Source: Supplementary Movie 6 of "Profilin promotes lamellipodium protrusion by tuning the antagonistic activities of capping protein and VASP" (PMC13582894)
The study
The authors use CRISPR/Cas9 in B16-F1 mouse melanoma cells to remove profilin 1 (Pfn1, an actin monomer-binding protein) and other actin regulators, alone or combined, and examine lamellipodia (flat protrusions containing branched actin networks), filopodia and cell migration.

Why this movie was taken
To examine the Arp2/3 complex, which nucleates branched actin filaments, in living cells with and without Pfn1. Left column: wild-type B16-F1; right column: Pfn1 knockout clone #20. Top row: phase contrast; bottom row: the same cells' fluorescence from transiently expressed EGFP-ArpC5B (ArpC5L), a small Arp2/3 complex subunit, shown in greyscale. Expression may differ between cells and it is not stated whether display contrast is matched, so raw brightness should not be compared directly between columns. Cells in microscopy experiments were generally plated on laminin-coated glass. The printed clock runs from 0 to 300 s; 61 frames, so about 5 s apart. Scale bar 10 µm.

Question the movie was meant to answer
Where is the tagged Arp2/3 subunit found in cells with and without Pfn1, and how do its distribution and the cell edges behave over time?

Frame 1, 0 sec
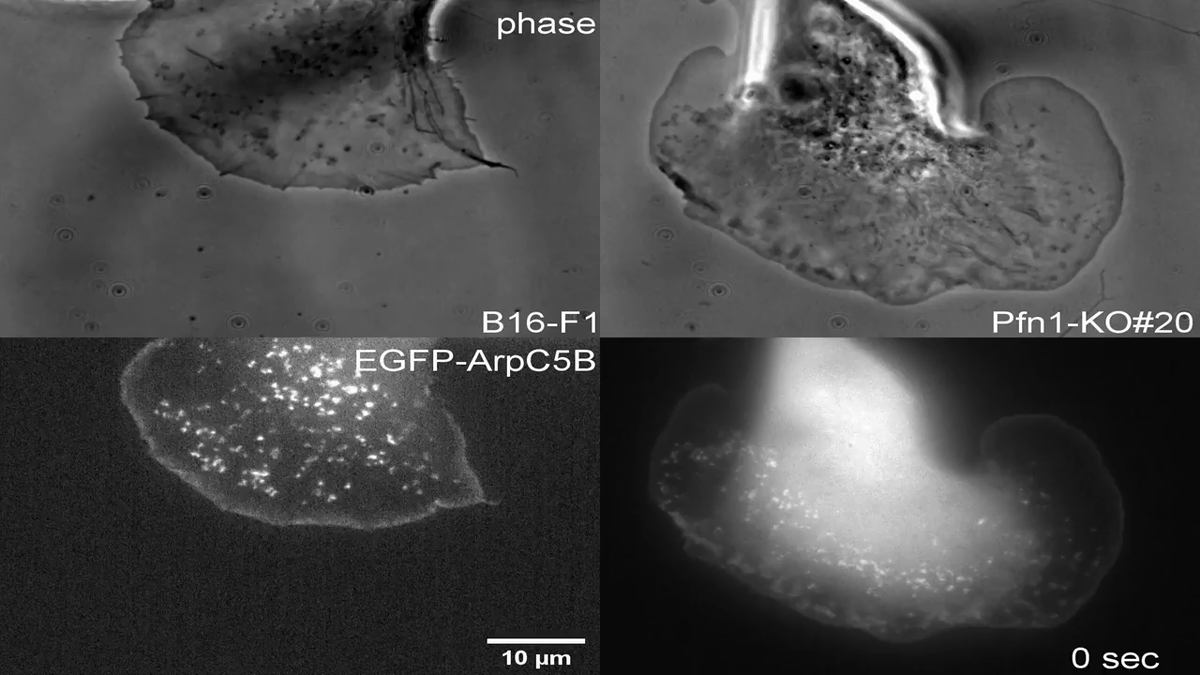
Each cell crawls by pushing out a lamellipodium, a thin sheet of branched actin. At its edge, Rac-activated WAVE complex is known to switch on Arp2/3, which seeds new filaments on the sides of old ones; their growing ends push the membrane while the network flows rearward and disassembles. Profilin normally binds actin monomers, limits spontaneous nucleation and delivers monomers to growing ends, particularly through formins and Ena/VASP. The experiment asks whether Arp2/3 still reaches the edge, and the edge still behaves normally, without Pfn1.

The wild-type cell already concentrates EGFP-ArpC5B in a narrow, nearly continuous rim along its convex front, where short spikes in phase contrast are probably microspikes or small filopodia. The Pfn1 knockout also spreads a broad front with rounded side lobes, and a fainter ArpC5B rim traces much of it, so Arp2/3 can localise there without Pfn1. Its edge looks smoother, with dark, ruffle-like folds along one flank. Both cells carry bright internal puncta, probably endosomes, where WASH is known to recruit Arp2/3. The knockout's bright body probably reflects diffuse tagged protein in thick cytoplasm, which makes its rim look weak by comparison. One frame cannot tell whether either edge is advancing.

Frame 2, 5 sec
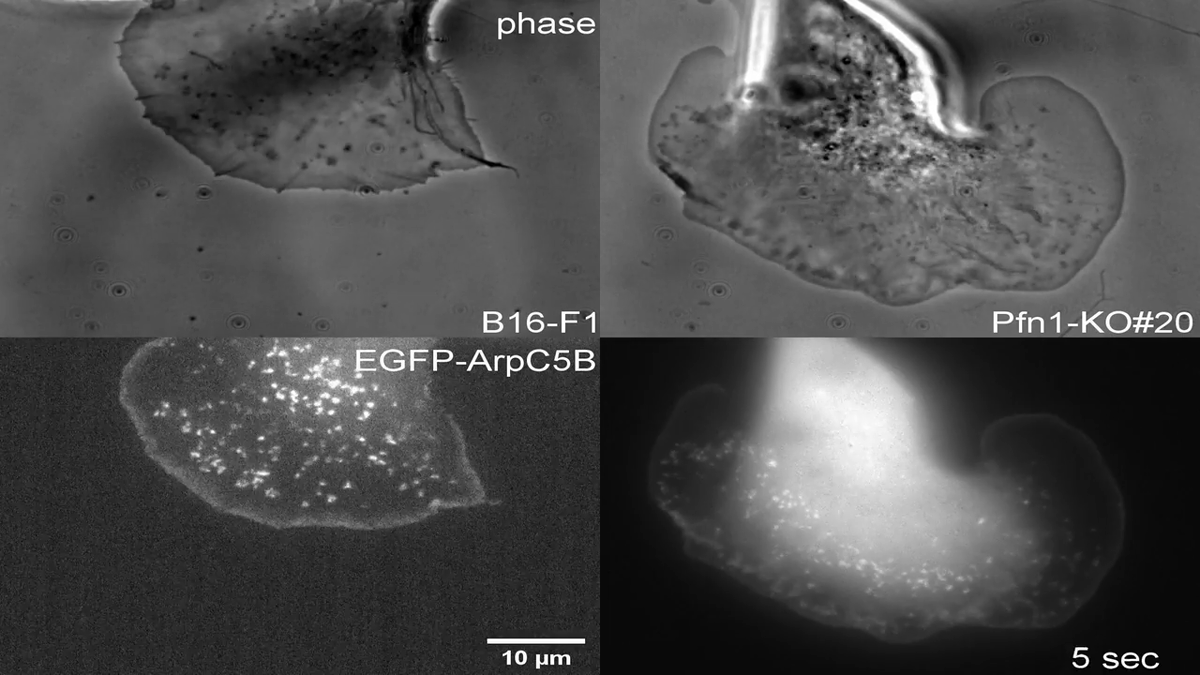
Over five seconds neither front clearly moves, so the edge is best read here from what holds its place. In the wild-type cell the ArpC5B rim stays continuous along the convex front, which shifts by no more than about 0.2 µm. Because lamellipodial networks are known to flow rearward and disassemble within tens of seconds, a steady rim probably means Arp2/3 is being replenished at the membrane, though this movie does not measure exchange.

The internal puncta mostly hold their positions, while some clusters change shape or shift slightly, as expected of small endosomes jostling or being tugged locally.

In the Pfn1 knockout, the dark fold along the lower flank remains one oblique band and changes only slightly in outline. An ArpC5B-rich band follows it, brighter than the rim elsewhere, while the sheet just below it carries a faint, even rim. This supports the ruffle reading: membrane there has probably lifted and folded with its branched actin, although overlapping layers would also raise the signal. The smooth side lobes keep their faint ArpC5B rim.

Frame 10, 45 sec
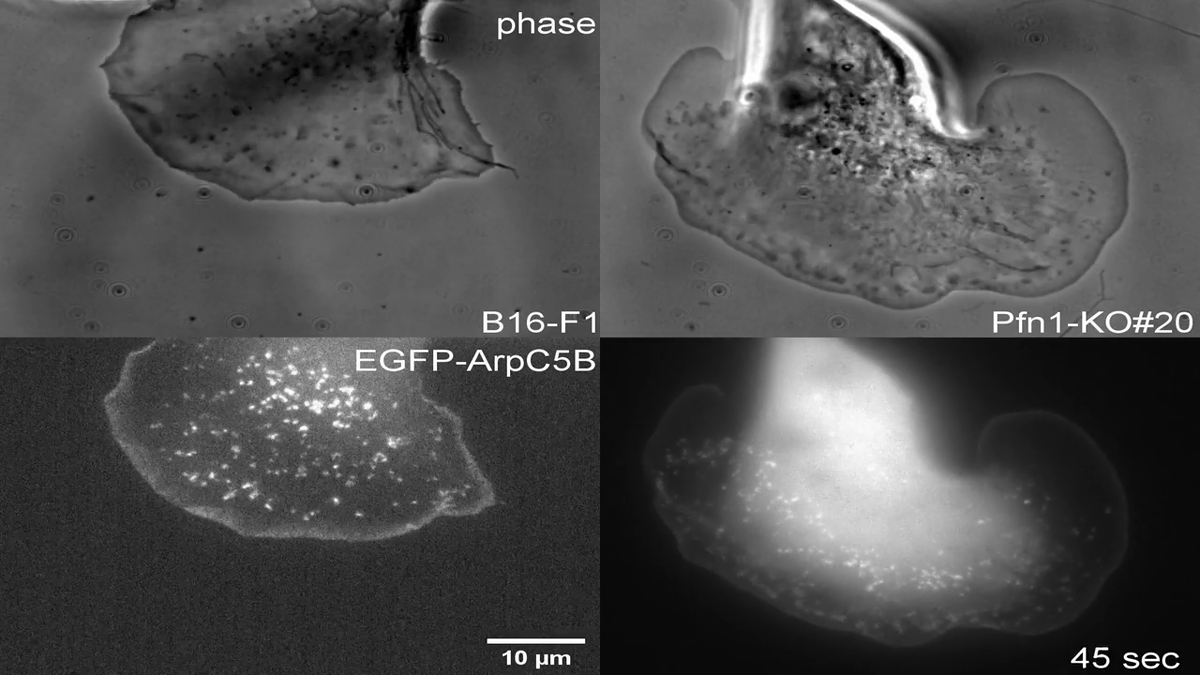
The wild-type cell is now clearly protruding: over 40 seconds its front advances by roughly 1.2 µm and its outer flank by about 1.8 µm, or 2–3 µm per minute. The ArpC5B rim travels with the membrane and stays continuous, even broadening along the outer flank. A fixed patch of complex would have been left behind, so this supports ongoing Arp2/3 incorporation at the leading edge. Many of the short spikes become less distinct, probably as the advancing sheet overtakes or absorbs them. Beside the rear corner, a small curved ArpC5B accumulation appears midway and then becomes irregular, probably a local fold or ruffle, while the thin fibre there remains in place.

The Pfn1 knockout gains at most about half a micrometre. Its faint rim persists, so Arp2/3 localisation alone does not ensure fast protrusion; limited filament elongation is a plausible reason. The flank fold does not vanish but thins to a narrow dark line that slides several micrometres along the margin toward the side lobe, while the sheet below it smooths out. This looks like a ruffle travelling sideways along the edge. Long dark threads also sharpen behind the front, probably mitochondria.

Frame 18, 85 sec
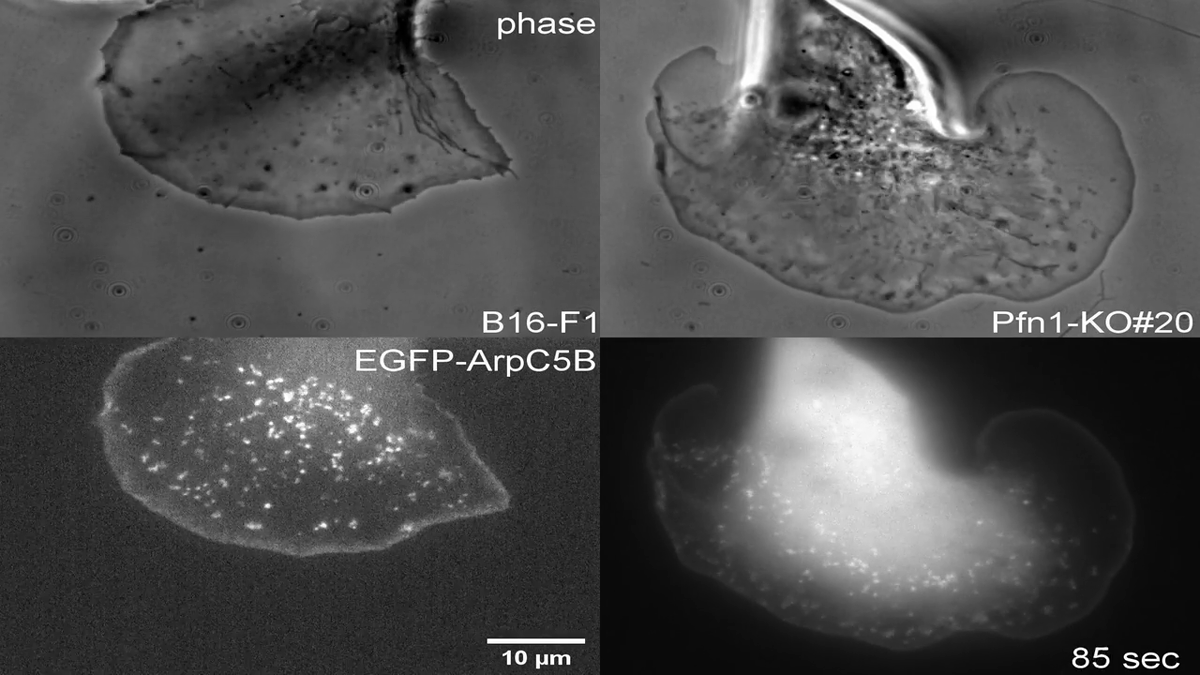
The wild-type cell keeps protruding at almost the same pace, its front gaining another 1.1–1.5 µm in 40 seconds and its outer flank slightly more, about 2 µm per minute. The ArpC5B rim stays at the advancing membrane, further evidence that Arp2/3 is continually incorporated there. The irregular accumulation near the rear corner resolves as the sheet fills out toward the tip of the thin fibre, so that local fold was short-lived. At the opposite corner, the pointed edge becomes blunter and an uneven ArpC5B patch appears, probably a small new ruffle. The internal puncta keep rearranging without joining the rim.

The Pfn1 knockout's edge behaves unevenly: one side lobe expands by 0.5–0.7 µm and the front by a few tenths. On the opposite lobe the travelling fold climbs further along the margin, and around 60–75 seconds a short stretch there turns back, drawing in by roughly half a micrometre and becoming dark and ArpC5B-rich. By 75–85 seconds a thin new sheet already pushes out beyond it, leaving the old fold as a curved ridge behind the edge. A faint rim persists on both lobes, so Arp2/3 presence does not predict whether the edge advances or withdraws.

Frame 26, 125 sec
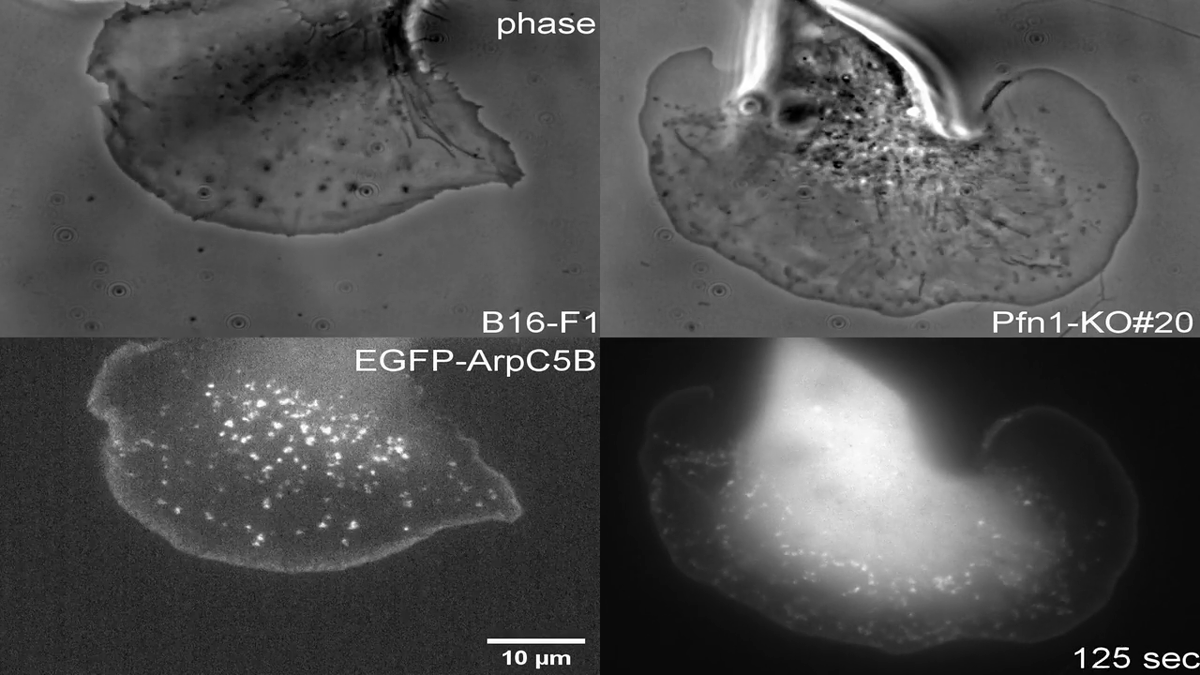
The wild-type cell keeps its front advancing, by roughly 1.4–1.8 µm in 40 seconds (2 to 2.7 µm per minute), with the ArpC5B rim still at the membrane. At the front-side corner, the small patch seen earlier grows into a dark fold rich in ArpC5B, strongest around 105–115 seconds. The edge there does not merely stall: it draws back by more than 1.5 µm within about 20 seconds while its neighbours advance. The fold then fades and leaves a notch, and the membrane behind it pushes out as a separate rimmed lobe. This fits a ruffle: an edge that lost its hold and folded back, carrying or accumulating branched actin that then disassembled. Several puncta along the outer flank dim or disappear, which could reflect endosome turnover or movement out of focus.

The Pfn1 knockout pushes its folded lobe out again by about 0.6 µm. The curved ridge left behind drifts inward and shortens, and the ArpC5B-rich patch at the margin breaks into separate spots. The other lobe and the front gain about 0.4–0.7 µm, and from about 90–95 seconds a dark, ArpC5B-enriched fold forms on that lobe's inner margin beside the cell body. Without Pfn1, this cell can still concentrate Arp2/3 locally and protrude again.

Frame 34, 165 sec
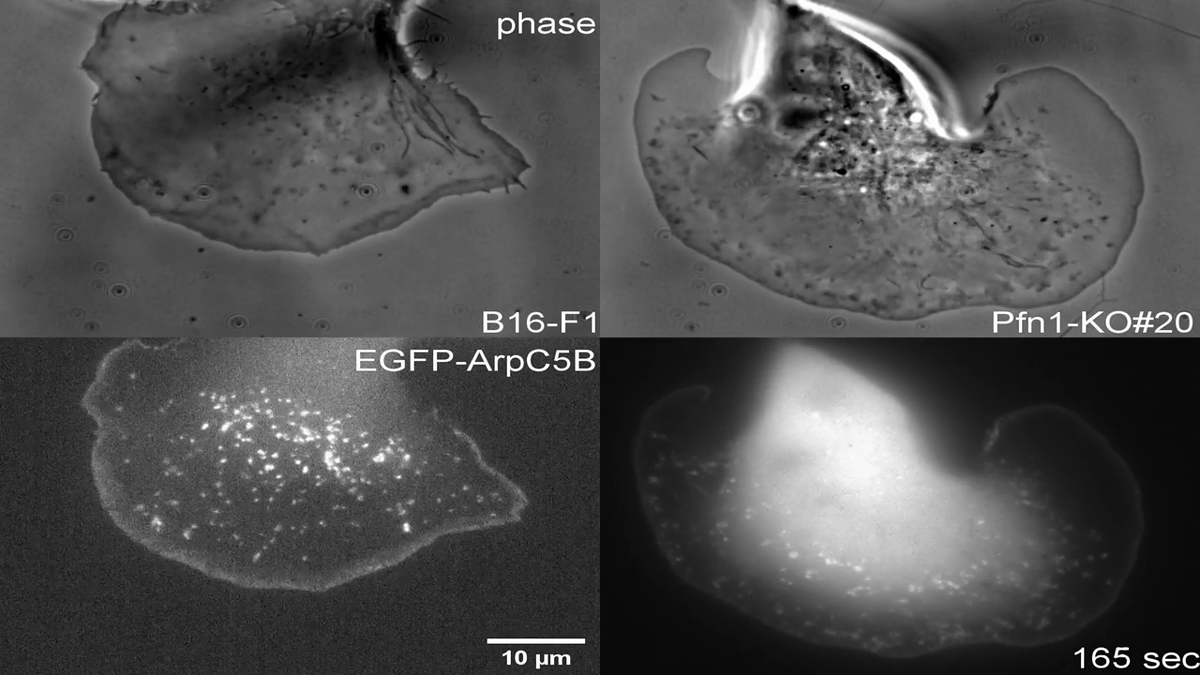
The wild-type cell sustains its protrusion at the same pace. Its front gains about 1.5–1.9 µm in 40 seconds and its outer flank about as much, with the ArpC5B rim still at the membrane. The front becomes more angular around a small apex and spikes reappear at the rear corner, probably filament bundles embedded in or emerging from the branched network. At the notch between the two lobes a second dark fold with raised ArpC5B flares at about 140–155 seconds and subsides, so that spot remains prone to folding and the lobes have not fused. New puncta appear just behind the outer flank while the central cluster rearranges, consistent with endosomes forming or moving into focus.

The Pfn1 knockout now advances slowly all round: up to about 0.9 µm on the recovering lobe and 0.3–0.6 µm elsewhere, with its faint rim retained. Its protrusion is therefore slowed rather than blocked, consistent with slower filament elongation. The ArpC5B-rich inner fold becomes shorter and more compact, and only a short remnant of the earlier ridge is left on the other lobe. Discrete dark threads that bend and relocate behind the front, without obvious ArpC5B, are probably mitochondria.

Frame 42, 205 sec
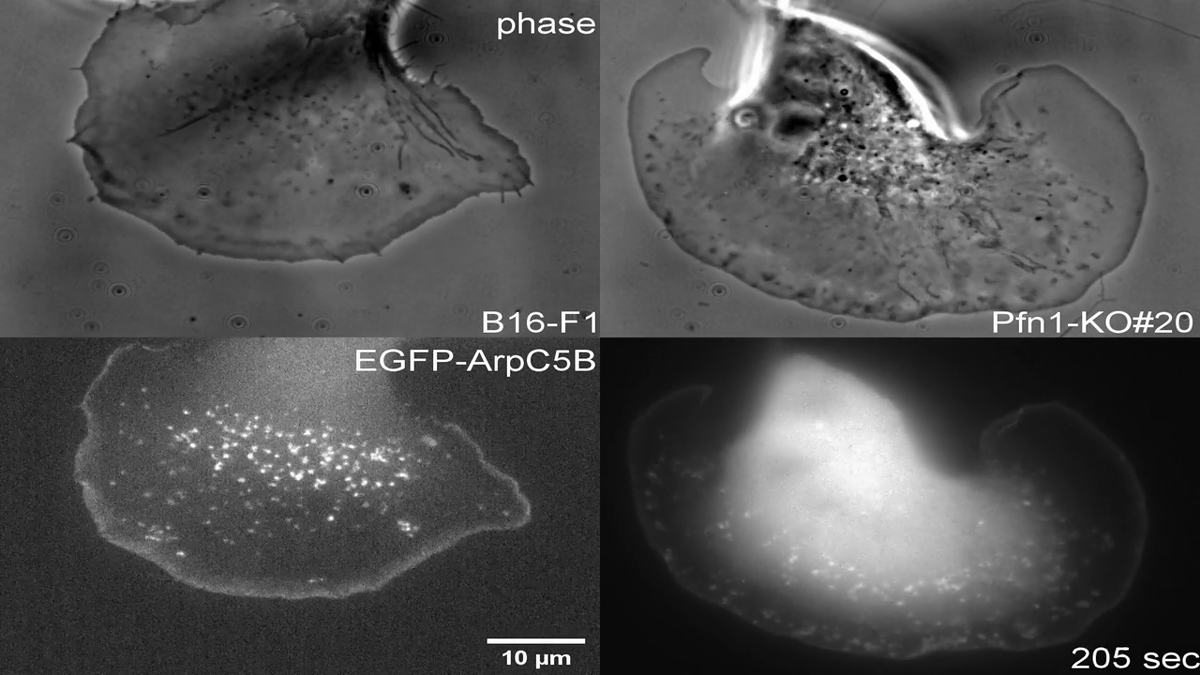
The wild-type cell redistributes its protrusion from the front to its outer flank. The front apex gains only about 1 µm in 40 seconds, below its earlier pace, while the neighbouring sheet catches up and flattens the angle. The outer flank advances roughly 1.5–1.9 µm and its notch becomes shallower as both lobes move outward. Below the notch, a dark, spiked fold develops by the end with a broad ArpC5B rim, probably a new ruffle. Fewer puncta lie close to the front, suggesting endosome turnover, movement out of focus or an edge outrunning them. A long dark thread, free of ArpC5B, extends about 6 µm from the cell centre toward the outer corner, probably a mitochondrion drawn along microtubules, though a filament bundle is possible.

The Pfn1 knockout still creeps outward by about 0.5–0.8 µm at its side lobes, with little gain at the front. Beside the cell body, a thin rimmed sheet pushes out beyond the ArpC5B-rich inner fold, so the fold first outlines a small pocket and then remains as an oblique ridge. It fades at its inner end and shifts along the margin toward the lobe's top. Sheet protrusion thus resumes in front of the fold before the fold itself has gone. Thread-like mitochondria now reach closer to the front.

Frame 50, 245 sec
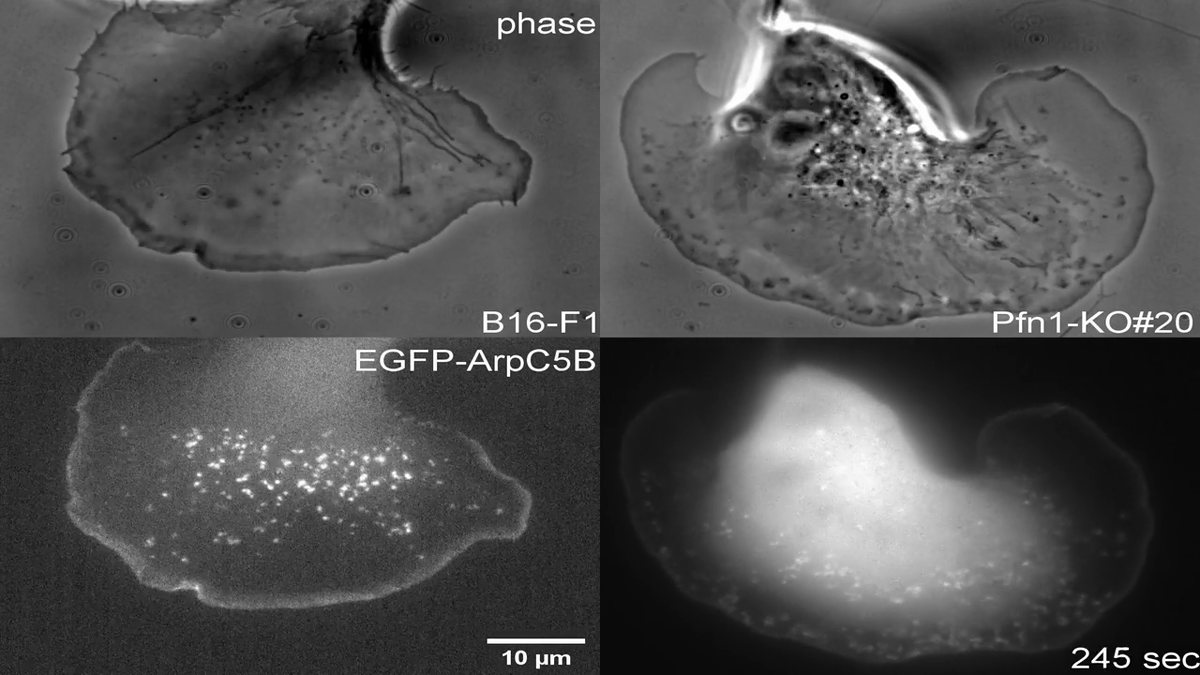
The wild-type cell keeps protruding, but its front no longer advances as one sheet. The front gains about 1 µm in 40 seconds, as does the outer flank, where the spiked fold smooths into a continuous ArpC5B rim. Between them a short stretch lags: from about 220–230 seconds a small bright ArpC5B spot forms there, and by 240 it sits at a sharp step in the edge. As with the earlier corner fold, branched actin probably piles up where membrane stalls or buckles beside faster neighbours. The margin near the rear tip also bulges outward by about 1.4 µm and the tip blunts, so protrusion is spreading around the cell.

The Pfn1 knockout creeps on, by about 0.5–0.7 µm on its side lobes and 0.2–0.4 µm at the front, with its faint rim retained. One lobe's hooked tip fills out. On the other, the inner fold slides along the margin to the lobe's top, about 5 µm in the minute before 245 seconds, while a smooth rimmed sheet takes its place. The fold therefore behaves as a ruffle travelling sideways, as on the opposite lobe earlier. The trailing margin of the cell body moves forward by about 1 µm, so slow protrusion is accompanied by faster body movement.

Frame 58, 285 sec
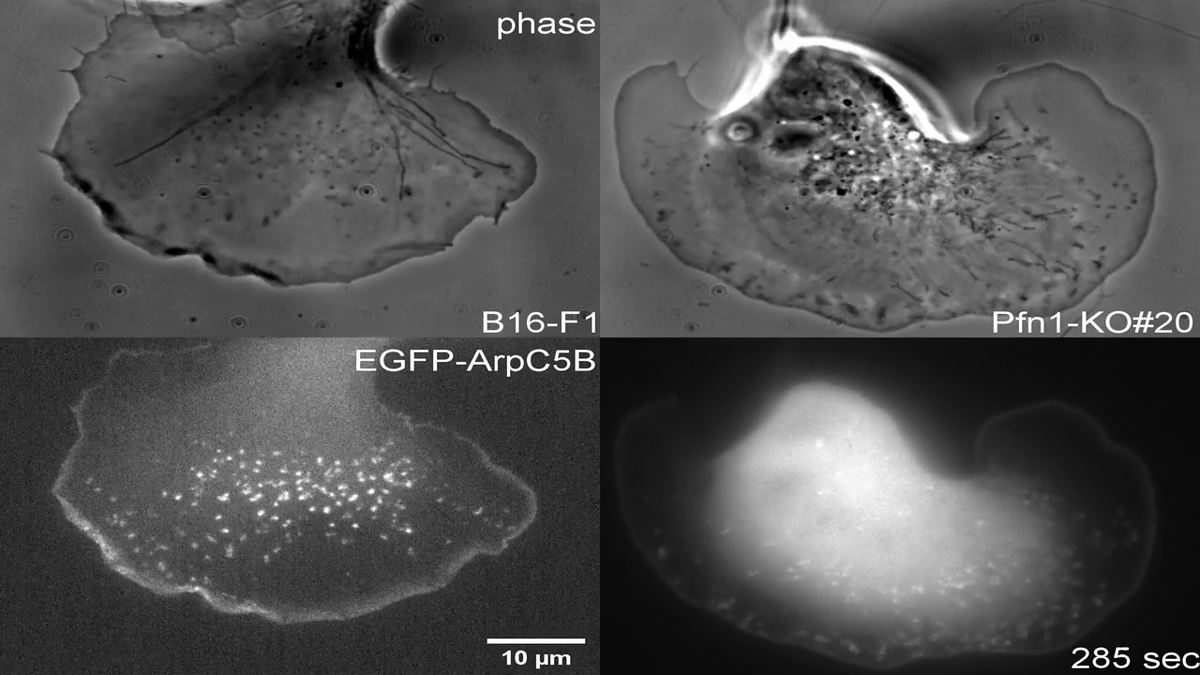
The wild-type cell now ruffles while it protrudes, and the ruffling stretch is the one that slows. From about 255 seconds dark folds arise at the lagging step, and from 270–280 seconds along the outer flank, where the ArpC5B rim becomes brighter, broad and uneven. There the edge gains only about 0.5 µm in 40 seconds, roughly half its previous gain, while the smooth part of the front gains about 1.4 µm. Branched actin is probably still being assembled in the folds, but poorly anchored membrane lifts and folds back. The step is therefore more likely an early ruffle than a simple stall. Behind the outer corner the side margin draws in, its rim fading and thin retraction fibres left outside it, so the cell narrows its protruding zone there. The rear tip rounds, and a small spiked step forms beside it.

The Pfn1 knockout's edge gains about 0.7 µm on one side lobe and 0.2–0.5 µm elsewhere, and its travelling fold has smoothed away. A shallow notch dents the outer margin of that lobe, with the faint rim retained. The trailing margin of its body moves forward by roughly 1.5–2 µm, so the rear is catching up with the front, probably through actomyosin contraction or loosening adhesions.

